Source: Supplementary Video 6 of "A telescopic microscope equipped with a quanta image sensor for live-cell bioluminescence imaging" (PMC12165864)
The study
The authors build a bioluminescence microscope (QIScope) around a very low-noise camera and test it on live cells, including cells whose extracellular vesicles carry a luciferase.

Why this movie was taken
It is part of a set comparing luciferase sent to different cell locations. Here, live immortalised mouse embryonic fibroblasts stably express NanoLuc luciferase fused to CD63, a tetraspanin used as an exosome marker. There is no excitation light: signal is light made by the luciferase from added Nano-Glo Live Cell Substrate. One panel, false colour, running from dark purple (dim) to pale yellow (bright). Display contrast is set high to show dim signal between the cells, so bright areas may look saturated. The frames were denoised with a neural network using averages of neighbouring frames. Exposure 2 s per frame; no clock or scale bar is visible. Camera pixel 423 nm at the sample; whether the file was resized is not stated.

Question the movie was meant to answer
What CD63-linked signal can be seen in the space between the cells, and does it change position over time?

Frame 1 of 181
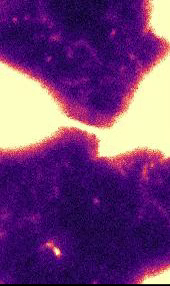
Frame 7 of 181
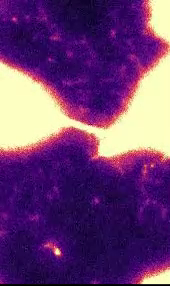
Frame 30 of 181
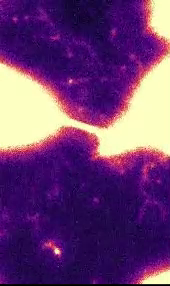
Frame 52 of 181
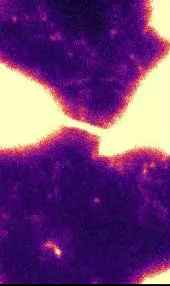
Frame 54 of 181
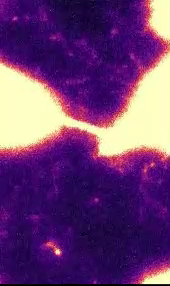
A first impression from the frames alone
One CD63 punctum switches between creep, a fast run, a pause and a second run, ending at the left cell. Seen: a compact punctum creeps, dims and blurs, reappears bright further along (frames 29 to 31), is compact again closer to the left cell by frame 37, and is lost in that cell's glow by about frame 43. All the other lasting gap puncta hold position. By the earlier estimates the creep is about 4 µm in 32 s and the fast run about 8 µm in 12 s, or roughly 0.1 and 0.7 µm/s. Known from other work: actin retrograde flow in filopodia is usually well below 0.7 µm/s, so simple surfing on actin flow fits the run poorly, though it could fit the creep. Inference: if the run were two-dimensional diffusion, 8 µm in 12 s implies an effective D near 1 µm²/s. That is plausible for a vesicle slowed near a surface, whereas the creep implies roughly ten times less. A change of state (weakly bound, released, rebound) therefore explains the track better than one mode of motion. Motor-like transport inside a thin process and slow medium flow remain open. The pixel scale of the file is uncertain, and one track cannot decide.

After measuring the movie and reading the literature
One glowing vesicle creeps, runs and slows
A single glowing vesicle between fibroblasts creeps, moves quickly, slows and moves on again; the paper already plotted the first part of this same track, and stop-and-go sticking is a likely but untested cause.

The binding-and-release cause is untested: one particle in one movie was followed, with no marker for membrane, matrix or flow. Of two further particles given the same test, the Myrpalm one fails and the second CD63 one passes only when its track is linked across gaps. The claim is therefore limited to this particle.

What is seen is sound. After removing repeated frames and background, the spot can be followed continuously for 66 s. It moves 4.6 µm in 32 s, then 7.8 µm in 12 s, slows, moves 3.7 µm in 8 s, almost stops for 8 s, and probably shifts another 5.4 µm across one weak frame. Fixed dots do not share this motion. The spot does not vanish between frames 22 and 28; it spreads and dims, as a fast particle would under a denoiser that pools neighbouring frames. Two corrections matter. It is still visible at frames 45-46 and probably 48-49. And it does not end at the left cell: it stays 7-11 µm from the saturated edge and runs toward the thin bridge until glow hides it.

A constant-diffusion walk seldom gives so quiet a stretch within this track: p is 0.011 or less over u0-37 and 0.006-0.046 over the published part, with 3-7-frame smoothing; an earlier version over u0-33 gave 0.006-0.050. The test was chosen after seeing the track. The fast run alone is ordinary, and persistence can come from denoising, so directed motion is not shown. The net drift is unexplained. During the run the second CD63 particle barely moved, which disfavours a common flow unless that particle was stuck. Actin surfing is too slow: about 2 µm/min for virus on protrusions against about 39 µm/min.

The source paper names a diffusing EV in this movie and plots its trace in Extended Data Fig. 8f. Allowing for a flipped axis, the trace matches our first 22-23 distinct frames in place, shape and extent, so the creep and first run are already printed. Fig. 3 adds still images only. The authors give one mean speed, 1.4 µm/s, and read it as restricted diffusion; our denoised track gives 0.36 µm/s, a difference not resolved here. Adhesion-set EV mobility and mode switching of single particles on cells are known. What is left is small: the unpublished end of one track, and a caution that one average speed hides its changing mobility.

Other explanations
1. Restricted diffusion in matrix, the authors' reading. It overlaps the best explanation and is not separable from it here. Against its simplest form: constant D fits this track poorly. For it: the Myrpalm track and the first 60 s of the second CD63 track are compatible with constant D.
2. Medium flow, with or without sticking (about 20%). For: net straightness 0.78, and both CD63 particles drift down the image overall. Against: during the first particle's run (+6.2, +5.6 µm) the second CD63 particle moved only (-1.0, -0.5 µm). A bound particle would not report flow, so flow on unbound particles stays open. Needs beads; cannot be run.
3. Transport in or on a thin process, or actin surfing (about 12%). Against surfing: the run is about 39 µm/min, and even the creep about 8 µm/min, versus 2.2 ± 0.8 µm/min for virus on protrusions and 1-5 µm/min retrograde flow. No process is visible along the path. A motor inside a process is not excluded; needs a membrane dye.
4. Two particles (about 5%). Against: continuous positions through frames 22-28, no coexisting spots, similar flux. The u33-35 jump is the weakest link.
5. Artefact as the whole effect (under 3%). Repeats removed, fixed dots stay, and the authors tracked what is very likely the same particle by hand.

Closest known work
Nearest: PMC12165864 (source, opened): very likely the same particle, about the first 46 s traced, restricted-diffusion reading. Left over: segmentation and the roughly 30 s after the trace ends.

PMC11526431 (passages opened): EVs in collagen I gels have bimodal mobility attributed to adhesion; transient or weak binding is suggested. Same: sticking sets mobility. Differs: EVs in gels, population histograms, not one changing track beside cells.

PMC2518865 (passages opened): single HPV-16 particles on cells show confinement, slow drift, fast random motion with transient confinement, and directed runs, with diffusive-to-directed switches at 2.2 µm/min. Same: mode changes of one particle. Differs: virus, actin protrusions, over ten times slower than the run here.

PMC11903687 (passages opened): single CD63 small-EV tracking on recipient membranes; the passages read showed no hops of this size.

PMC10938137 (abstract only): membrane-matrix interactions alter vesicle diffusivity in hydrogels. PMC7190671 (abstract only): live pHluorin-CD63 reporter.

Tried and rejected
Generalising dwell-and-hop to all mobile vesicles: rejected. By eye the other two particles also seem to dwell and hop, but the same test fails for Myrpalm (p 0.37-0.53 smoothed, 0.18 unsmoothed) and for the first 60 s of the second CD63 particle (p 0.24-0.41 smoothed, about 0.1 unsmoothed); its full track passes only with links across gaps of up to about 14 s. Two-particle explanation: disfavoured by the continuous track. Stage drift: excluded. Common flow at the moment of the run: disfavoured. Convergence on the left cell: not seen. Maximum displacement, step persistence and straightness: no use as proof of directed motion. A map of transients over all of Video 2 was mostly cell-edge changes and gave no census of moving particles. Tests the claim needs that cannot be run here: raw photon data, beads, membrane dye, inhibitors, many more tracks.

